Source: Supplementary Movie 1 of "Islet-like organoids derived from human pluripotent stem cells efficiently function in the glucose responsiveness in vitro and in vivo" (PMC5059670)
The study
The authors take human embryonic stem cells (hESCs) stepwise through definitive endoderm, pancreatic endoderm and endocrine progenitors to hormone-expressing endocrine cells, then test the cells' properties in culture and after transplantation into diabetic mice.

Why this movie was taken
It follows endocrine cells after they are taken out of flat culture. They were separated into single cells with Accutase, treated with the ROCK inhibitor Y27632 to aid survival, and seeded in non-coated wells (the standard protocol uses 50,000 cells per well of a 96-well plate) in the last-step differentiation medium. Single panel, grey transmitted-light view, no fluorescent marker. Live imaging at 37 °C with 5% CO2, one image every 5 min for 24 h; the file has about 140 frames, fewer than that interval implies, so the time per frame is unsure. No clock is printed. The scale bar is marked 100 pixels, with no size in µm given. The hESC line is probably H1 (not stated for this movie).

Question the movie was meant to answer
How do the dissociated endocrine cells behave, and how does their arrangement in the well change, if at all, over the recording?

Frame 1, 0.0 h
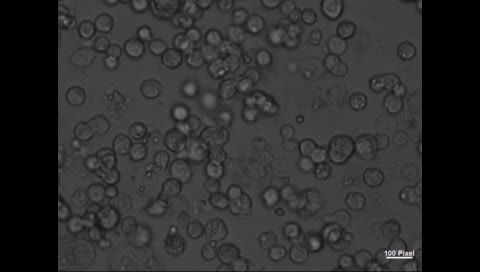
These are endocrine cells made from human embryonic stem cells, the in vitro counterpart of the hormone-secreting cells of an islet. In the pancreas, such cells are held together by cadherins and NCAM, and contact with neighbours supports their survival and coordinated secretion. Accutase has cut many of the proteins that tied them to each other and to the culture surface. Detached epithelial cells often over-contract their actomyosin, bleb and die; Y27632 blocks ROCK and so dampens that contraction. In an uncoated well the cells have little matrix to grip, so the experiment asks what they do when neighbours are their main potential adhesive partners.

At the start the population is dispersed but not perfectly single. Most cells are spherical and smooth-edged, with no spread lamella, as expected when adhesions are lost and cortical tension sets the shape. Many stand alone, while others touch in pairs, short chains and small irregular clumps whose members mostly keep separate round outlines; these may be incompletely dissociated remnants or cells that merely settled together. Some cells lie above the focal plane, probably still settling or resting on others. Pale, low-contrast ghosts and granular patches are probably cells lysed during dissociation. Cell identity cannot be read here, since no hormone marker is present.

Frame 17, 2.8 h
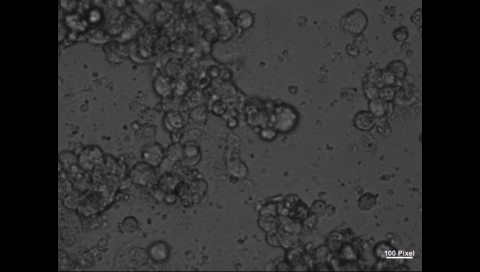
The endocrine cells are reassembling: in under three hours of label time, an almost dispersed population has become a few multicellular aggregates joined by cell bridges, leaving open floor and few single cells. Joining is fastest early. Small groups gather by 0.5 h and link into branching strands by about 1.4 h; thereafter the strands mostly thicken and tighten. Groups also move as units: one containing a large round cell travels toward the central strand and docks at its end.

Settling and drift probably supply some first contacts, but continued drawing-in suggests that cells hold and pull on one another, probably through surviving or newly made cadherins coupled to actin; in the developing pancreas cadherins are needed for the first clustering of islet cells (PMC2628879). ROCK inhibition evidently does not prevent this. Compaction is only partial: outlines blur inside aggregates, yet many cells still bulge from lumpy edges. One pale, tapered cell remains tethered to a granular trail, possibly lysed-cell material. The remaining singles stay rounded. The one flat object among them is a thin disc with a nucleus-like centre, two to three cell diameters wide, below the lower-left mass: a spread cell or a flattened ghost, with a round cell settled against its rim.

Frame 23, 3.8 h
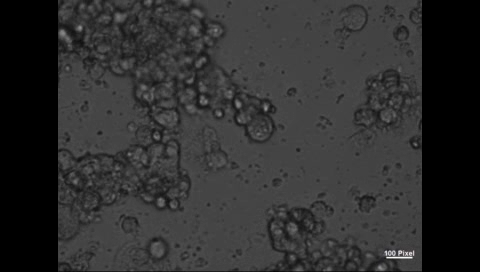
The aggregates are now shortening and thickening more than recruiting new cells: contact-driven spreading of junctions and cortical contraction are probably turning loose strands into compact masses. The side arm carrying the large round cell is reeled steadily toward the upper mass, and the notch at its base closes as cells pile in. That mass grows denser and blurrier, as expected if cells stack out of the focal plane. In the lower-left aggregate, the outer lobe is drawn inward and bulging cells flatten into a smoother shared edge; the lower aggregate also acquires a smoother border.

Isolated round cells hardly move meanwhile, which argues against bulk drift and for tension carried through cell contacts. The thin bridge between the two left-hand masses supports this: its larger cell is stretched into a teardrop by about 3.1 h, then broadens against the upper mass, while the small cell below remains a weak link. The pale tapered cell and its trail also shift toward the masses, perhaps dragged by attached material.

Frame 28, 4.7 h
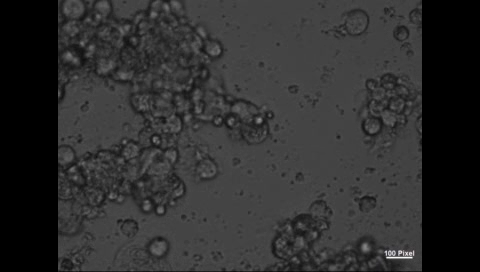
Compaction continues within the aggregates, but not equally in all of them. The large round cell on the side arm is held and drawn in with the arm but not yet incorporated: neighbours crowd over part of it and its image dims, probably as adhesive contact spreads across its surface, while a round outline persists. The lower aggregate draws in to a smaller, rounder body, while the lower-left one pulls its outer edge inward. In the bridge, the larger cell broadens and presses against the upper mass, yet the two masses have not fused.

The right-hand cluster tightens slightly, but its cells keep separate round outlines, and one at its edge becomes rounder; these cells probably have weaker junctions or are less healthy. The pale tapered cell rounds up as its trail shortens and fades, though a thin spike still points toward the bridge, so some of that trail may have been the cell's own extension and not only lysed material. Unattached round cells still stay nearly in place, supporting contraction through contacts over bulk drift.

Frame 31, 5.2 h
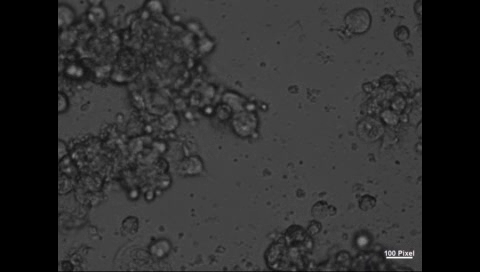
The aggregates keep contracting, and the two left-hand masses are now being drawn together. The lower-left mass shifts up and inward, the link between them fills with crowded cells, and a pale cell beside it moves in the same direction. The side arm shortens too, with its large terminal cell still distinctly round.

Tension also tests weak contacts. The lower aggregate rounds up and pulls away from a cell at its upper edge, which stays where it was while a smaller neighbour is left at the aggregate's margin. That contact probably had too little cadherin adhesion to withstand the pull.

In the right-hand cluster, the edge cell that had rounded up swells, loses its sharp rim and becomes pale and mottled, most strikingly between 4.8 and 5.0 h. This suggests membrane failure and necrotic death, although flattening could look similar. ROCK inhibition evidently does not rescue every cell, if so.

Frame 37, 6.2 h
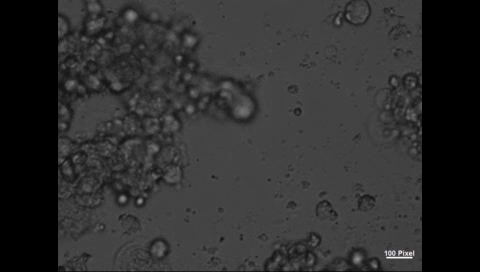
The aggregates are still contracting, and part of the upper mass now appears to be lifting into a thicker body. The side arm draws up and in, and its end cells merge into a smooth, blurred cap by 6.2 h, while floor debris and the lower-left mass stay sharp, so refocusing alone is unlikely. Junctional adhesion with cortical tension, unopposed by grip on the floor, would do this. A small cell at the arm's tip disappears after 6.0 h as a similar one appears on the floor nearby, probably shed. The pale cell beside the lower-left mass is drawn against it, though a gap still separates much of the two left masses.

The right-hand cluster moves outward as a unit, perhaps pulled by cells beyond the field, while nearby singles stay put. Its mottled edge cell seems to persist only as a faint ghost, favouring death over flattening. An isolated round cell near the upper right breaks into granular remains between 5.5 and 5.7 h. Another, below the lower-left mass, turns paler and mottled but keeps its outline. Lost survival contacts or Accutase damage could explain the loss, but other singles remain intact.

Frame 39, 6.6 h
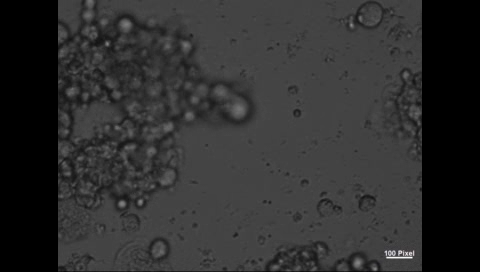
The aggregates keep contracting, and the two left-hand masses now behave more like one body. The upper mass pulls in its outer edge cells and side arm, whose end remains two blurred lobes well above the floor. At the junction with the lower-left mass, crowded cells form a more continuous bridge, and the pale cell on the latter's flank moves inward. Spreading cadherin contacts plus cortical tension probably drive this, although distinct outlines show that fusion is incomplete.

The lower aggregate tightens too: the small cell projecting from its upper margin is drawn down against it, so that contact, unlike the one lost earlier, bears the load. The right-hand cluster retreats farther outward, leaving its faint ghost cells behind, consistent with dead cells no longer coupled to it.

One large round cell at the upper right also travels outward, trailing a small bright body and fine strands. Material has clung to that side of the cell since before 4 h. It could be blebs, thin protrusions or sticky debris; the cell's movement shows that not every isolated cell is stationary.

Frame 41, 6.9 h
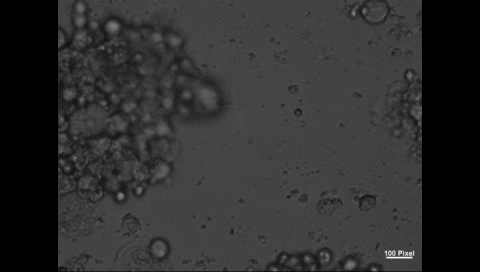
The two left-hand masses are closing on each other as one contracting tissue, and the side arm is now nearly absorbed. Most of the arm's retraction comes after 6.7 h: its two lobes, still distinguishable then, become a single blurred, dark-edged cap against the upper mass by 6.9 h. Neighbours have probably spread their contacts over the large terminal cell while cortical tension pulls it in, although the cap sits too far above the floor to tell whether that cell still has its own boundary.

The upper mass draws inward from its outer edge while the lower-left mass moves up, carrying its small rim cells; crowded cells bulge into the gap, which narrows but stays open. The granular patch and nearby single cell below stay put, so this is tissue traction rather than drift.

The lower aggregate slips farther out of the field, its exposed margin cells still distinctly round. The large upper-right cell moves outward again, and its fine strands travel with it, so they are attached, though whether they are protrusions or debris remains unclear.

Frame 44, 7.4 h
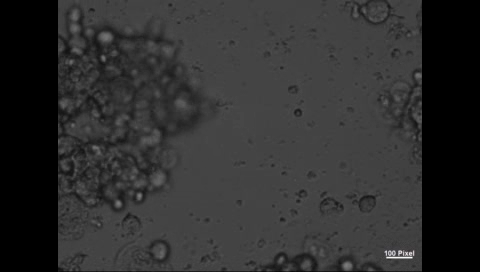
The side arm is now almost fully absorbed into the upper mass. Its blurred cap draws in steadily, narrows to a point at about 7.1 h, then rounds off into a broad shoulder by 7.4 h. The whole upper mass shrinks with it, as its outer rim and upper edge cells move inward and individual cells become harder to resolve. Growing cell contacts and cortical tension probably continue to stack cells into a thicker body. Floor debris at the cap's former tip stays behind, so it was not tethered to the tissue. Cells bridging the two left masses move inward too, but a pale gap remains between them.

Contraction also leaves damaged cells behind. A bright-rimmed cell on the lower aggregate turns pale by 7.1 h and becomes a faint granular ghost as its neighbours retreat, suggesting membrane failure. The right-hand cluster withdraws similarly, exposing pale, swollen outlines, and a pale round cell is left outside the lower-left mass. Dying cells probably lose cadherin–actin coupling, so compaction may sort them out, although weak adhesion could instead have come first.

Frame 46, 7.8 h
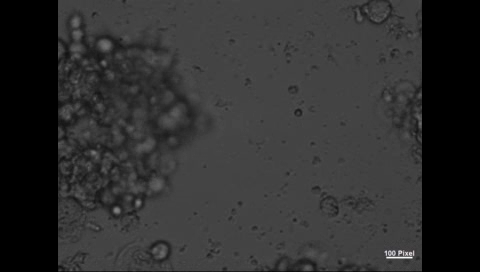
The two left-hand masses now move as one mechanically coupled tissue. The upper mass's upper edge and the lower-left mass's rim cells shift the same way, into the space below, while floor-bound cells stay put. The lower mass had risen toward its partner until 6.9 h and has since reversed, so an imbalance of traction across the joined body probably moves both. The pale gap between them becomes mottled and less distinct as cells crowd its margins, but it is not clearly closed. The absorbed arm's cap pulls in slightly and still shows bright lobes, so individual cells may persist within it.

Outside the aggregates, death continues. Of two neighbouring isolated cells, one loses its sharp rim and turns mottled by 7.6 h, then collapses into scattered granules by 7.8 h, consistent with membrane rupture; the other keeps its outline. The pale cell below the lower-left mass looks distorted and only part of its rim shows as the advancing mass reaches it, so whether it is damaged or just partly covered is unclear. Contact may favour survival, but damaged cells may simply fail to join. The right-hand and lower aggregates retreat farther from view.

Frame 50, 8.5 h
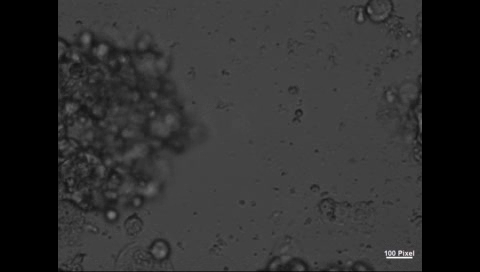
The joined left-hand tissue is still tightening, now mainly by pulling in loose cells at its edges. The short chain on the upper mass shortens and tilts by 8.1 h, leaving one rounded cell near the margin by 8.5 h; the others were probably drawn in by cell contacts and cortical tension, though some may be hidden. The absorbed arm's shoulder moves inward again. The lower-left mass gains a smooth, curved border facing its partner by 8.3 h, as expected if neighbouring cells flatten against one another, but it also shows the two masses remain distinct. Smoothing is uneven, since another round cell now bulges from the upper margin.

The surviving cell of the isolated pair turns granular and its rim thins by 8.3 h, yet it keeps a definite outline beside its neighbour's scattered remains, so its membrane probably still holds. Below the lower-left mass, the mottled cell shows a full round outline again after the tissue reaches it, so it has been neither crushed nor taken in, which suggests poor adhesion. The lower aggregate reverses slightly into view, so its retreat is not steady.

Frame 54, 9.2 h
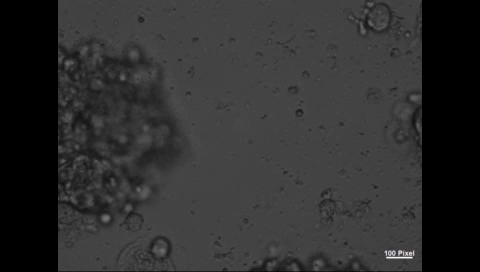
The joined left-hand tissue keeps compacting, with its upper mass drawn inward and toward its partner. Two cells projecting from its upper edge stand out at 8.8 h, crowd together by 9.0 h and lie within a lumpy but continuous margin by 9.2 h, probably as spreading junctions and cortical tension pull them in, although a faint arc left above them could be the ghost of a cell that ruptured. A third rounded cell moves with this edge but still bulges. The absorbed arm's blurred shoulder descends over the outer notch between the masses. Because it lies above the floor, it may overhang rather than close the gap, and the lower-left mass keeps its curved border.

At the right-hand cluster, a pale cell and a smaller neighbour shift with the margin, so pale cells are not always uncoupled. The lower aggregate returns partly to view with separate, round edge cells, showing uneven compaction. The large upper-right cell again shows a beaded strand beside the bright body hanging from it, either protrusion or adhering debris.

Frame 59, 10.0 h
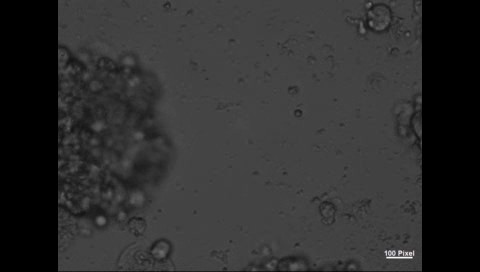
The joined left-hand tissue is still compacting, and the two masses are becoming harder to tell apart. The upper mass's upper edge sinks toward its partner, while the absorbed arm's shoulder draws in and down and rounds from a blunt point into a lobe by 10.0 h, leaving a shallow notch above it. Cortical tension acting across joined cells would probably round the lobe this way. The lower-left mass's curved border, still traceable at 9.7 h, is no longer distinct by 10.0 h; its cells may have formed junctions with the upper mass, but the overhanging lobe could simply hide the boundary. Rim cells shift with the tissue, but the mottled cell below does not follow them inward.

The lower aggregate's separate edge cells give way to a broader, smoother margin, although part of it is out of view. At the right-hand cluster, pale cells now crowd against the margin.

The granular cell of the isolated pair still keeps a definite outline, so loss of smoothness alone does not mark rupture.

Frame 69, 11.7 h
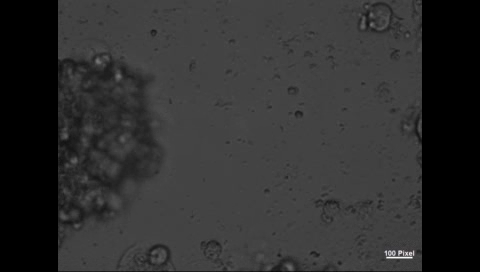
The joined left-hand tissue is still compacting, but its two masses remain distinct for most of the interval. Their dark curved boundary is clear again from 10.4 to 10.9 h, so its absence at 10.0 h did not mean fusion; by 11.7 h only its outer stretch can be traced, as new junctions or overlying cells could hide the rest. The upper edge sinks throughout, then the outer lobe and lower rim cells shift inward together after 11.4 h, probably as cortical tension pulls through their contacts. The lobe persists, so rounding is incomplete.

The mottled cell below does the opposite: it travels several diameters away from the tissue, fastest between 10.4 and 10.9 h. On the way it meets a round cell that stays nearly put, overlapping it at 10.5 to 10.7 h and passing on, so contact alone does not make cells stick. It shows no lamellae and becomes lumpier by 11.4 h, suggesting that it rolls loosely rather than crawls, though active movement is possible. The isolated granular cell turns hook-shaped and its lower rim fades at times, but its body persists. The right-hand and lower aggregates withdraw again.

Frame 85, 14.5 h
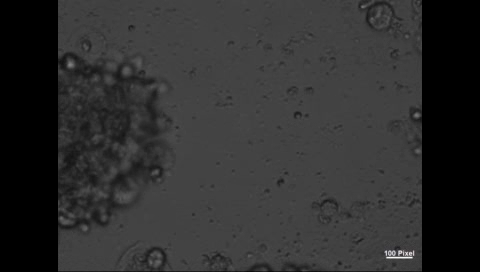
The joined left-hand tissue has stopped tightening steadily. It is smallest near 12 h, then its outer edge advances slightly and separate round cells emerge along it, at the upper corner and outer lobe from about 13.1 h. Cells may be rearranging or being squeezed from the margin where adhesion is weakest, although the whole mass may also have shifted or rolled. The last outer stretch of the curved boundary is traceable to about 12 h and then lost, which favours merging of the two masses, though stacked cells could still hide a seam.

At the upper margin, a bright cell swells into a pale, granular globe by 12.1 h and moves clear of the edge. By 12.8 h a round body lies inside a wide, faint ring, and by 13.1 h only a small dense body is left in it. This looks like a cell that is expelled while its membrane balloons and fails, leaving a shrunken remnant in a ghost. A swollen, pale cell also bulges from the outer lobe at 14.0 to 14.2 h.

The mottled cell that had travelled away loses its round outline by 12.3 h and ends as a granular heap, so its earlier displacement was probably passive. The right-hand cluster withdraws again after 13.6 h, leaving a pale ghost.

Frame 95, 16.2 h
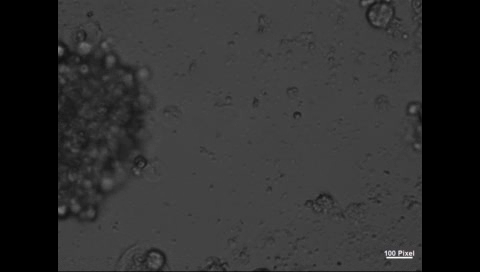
The joined left-hand tissue first rounds into a more spheroid-like body, then shifts abruptly. From 14.8 to 15.9 h the notches along its outer edge give way to a continuous convex border, as expected if cortical tension acts across joined cells, while a few round cells stay perched outside it, probably weakly adherent. A large granular cell-like body keeps a clear outline within the tissue over the same period. It may be the large cell from the absorbed arm, so incorporation need not erase individual boundaries.

Then, in the single step from 16.1 to 16.2 h, the tissue's outline loses about a sixth of its visible area: the outer edge retreats by about a cell diameter and the upper edge rises. The internal body vanishes and a different set of cells appears, while a round cell on the floor stays in place and equally sharp. Rolling, or sudden detachment from something that held it, fits this better than steady contraction or a change of focus. The retreat leaves granular remains and a faint ghost outside the margin, beside a sharply outlined rim cell.

The granular isolated cell near the lower right becomes lumpier inside but keeps its body beside its neighbour's remains.

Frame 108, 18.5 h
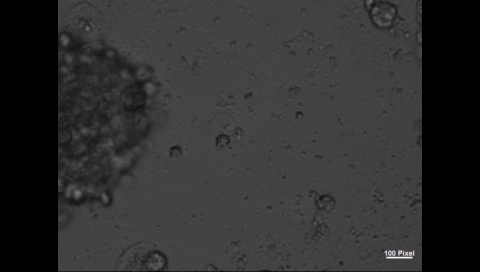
The joined tissue is now holding together as a rounded, dome-edged body while shedding weakly attached cells. After the jump at 16.2 h its position changes only gradually: the outer margin creeps outward while the lower edge draws up, which suggests rounding or slow rolling of a coherent mass more than uniform shrinkage. Junctions and cortical tension probably maintain the convex border, although a few round cells still perch on it.

The sharply outlined rim cell leaves the margin with its granular neighbour and pale ghost, travelling several cell diameters by 17.3 h and then nearly stopping. Their shared motion suggests sticky remains tether them, and the lack of lamellae favours passive displacement. A second round cell emerges at the margin by 16.9 h, moves out, and loses its smooth outline by 18.5 h, possibly dying.

Near the lower right, the dead neighbour's remains stay tethered to the granular cell and swing from beside it to below it by 16.7 h, so gentle fluid movement, perhaps stirred by the tissue's shift, may also carry the shed cells. The granular cell itself has a definite round outline. The right-hand cluster withdraws almost completely from view.

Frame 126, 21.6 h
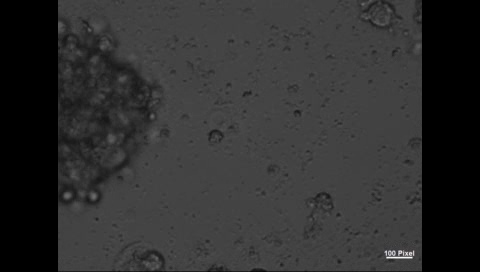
The joined tissue holds its overall size and position while its surface cells keep rearranging, so compaction has probably given way to slow remodelling. A large granular cell-like body at the outer margin becomes sharply outlined at 20.5–21.2 h, then abruptly loses its smooth rim by 21.4 h and is only a granular patch at 21.6 h. A small bright bead on its flank stays sharp throughout, so loss of focus is an unlikely explanation; the cell may have ruptured, although the tissue may also have rolled. Below it, the blurred flank becomes a straighter, darker edge with a large pale cell just inside, as expected if cells flatten together under cortical tension. The two cells on the lower rim instead become rounder and more separate while staying at the margin, suggesting weak contacts that still hold.

The second shed cell travels several diameters farther from the tissue and fades to a pale granular disc, probably dying and carried passively. Another faint round body stands clear near the outer margin by 21.1 h. The lower-right cell looks lumpy where small granular bodies cling to it, but keeps its outline. The large upper-right cell turns angular, with a short knob on its side from about 19.5 h: a bleb or protrusion, or adhering debris.

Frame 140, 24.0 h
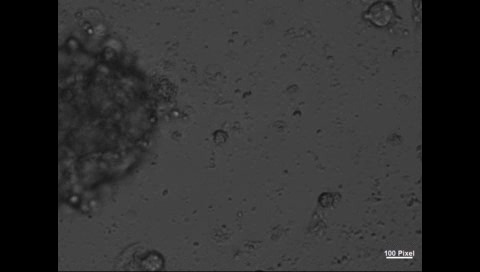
The joined tissue keeps its domed shape while clearing material from its surface. A dark granular body bulges from the outer margin by 22.4 h, at the place where the large granular cell lost its rim and beside the same bright bead, so it is probably that cell's remains. It moves outward as a smoother border forms behind it, and by 24.0 h it is a paler, frayed clump beside beaded debris, still close to the tissue. Healthier neighbours may be re-sealing their contacts and pushing it out, though slow rolling could also expose it.

Pale, swollen outlines lie above the upper edge, probably more cells left outside. Interior cells become harder to resolve, but a curved line sets off the lower flank, so the masses may not be fully merged. The two lower-rim cells come together by 21.9 h and stay attached, supporting weak contacts that hold. The second shed cell curves round on a bent path and then nearly stops out on the open floor, which fits passive drift. The granular lower-right cell still has a round outline, hours after its neighbour broke up.

By the end, dispersed cells have rebuilt a cohesive, spheroid-like tissue, without all being incorporated.

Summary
Endocrine cells stripped of their attachments by Accutase rebuild a tissue from contacts with each other, probably through cadherins coupled to actin, since the uncoated floor offers little grip. At 0.0 h the cells are mostly round singles, pairs and small clumps. They gather by 0.5 h, link into branching strands by about 1.4 h, and form a few aggregates by 2.8 h. From 3 to 8 h, strands shorten, a side arm is drawn into the upper mass, and two neighbouring masses become mechanically coupled. Many floor-bound cells stay nearly still meanwhile, favouring traction through contacts over bulk drift. Shrinkage levels off near 12 h. By 15–16 h the joined tissue has a convex border; at 16.2 h it loses about a sixth of its visible outline in one step, with the floor still in focus, which suggests rolling or detachment. It then remodels slowly, probably under cortical tension, and cells and debris leave its margin. At 24.0 h it is a dense, dome-edged body, cut off by the field. Label times are uncertain.

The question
The dissociated cells reaggregate: a dispersed population becomes a few three-dimensional, spheroid-like clusters with open floor between them. The movie answers clearly at this level. Compare 0.0 h (scattered round cells) with 2.8 h (connected aggregates), 6.2 and 7.8 h (arm and masses drawing together) and 24.0 h (one compact, rounded body). Not every cell joins; some remain single, and others become granular or are lost from the margin. The answer is partial for detail: aggregates extend beyond the field, so final size and number are unknown, and the seam between the merged masses is unresolved. Without markers, the movie cannot show hormone identity, internal organisation or function.

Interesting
First, compaction proceeds after ROCK inhibition. In other cell types Y27632 lowers tissue surface tension and slows sorting in aggregates without abolishing it (PMC10403547), so remaining myosin activity, junction spreading or fading inhibitor could drive it here. Compaction is well supported; its mechanism is a guess. Continuous Y27632, washout, blebbistatin and E-cadherin or NCAM blockade, with actin imaging, would separate these.

Second, granular or pale cells accumulate outside the tissue, and cells leave its margin: one swells into a ghost at 12–13 h, others are shed from 16 h, and a large granular cell loses its rim at 21.4 h before a clump emerges at the same place. Aggregation may sort out damaged cells, or weak adhesion may come first and death follow. I am moderately sure of cell loss but unsure of active expulsion, because granular looks alone do not prove death: one such cell kept its outline from about 8 h to the end. Propidium iodide, a caspase-3/7 reporter and labelled junctions would show the order.

Third, a few cells outside the aggregates persist to 24.0 h with clear outlines, most plainly the large upper-right one, so joining a cluster may not be strictly required for short-term persistence. A round cell at the lower left persists too, but it sits against a broad flat disc, a spread cell or a ghost, so it is not a clean test of life without contact. Viability is unproven; they may be another cell type. Viability dyes, hormone staining and tracked sparse seeding would test this.

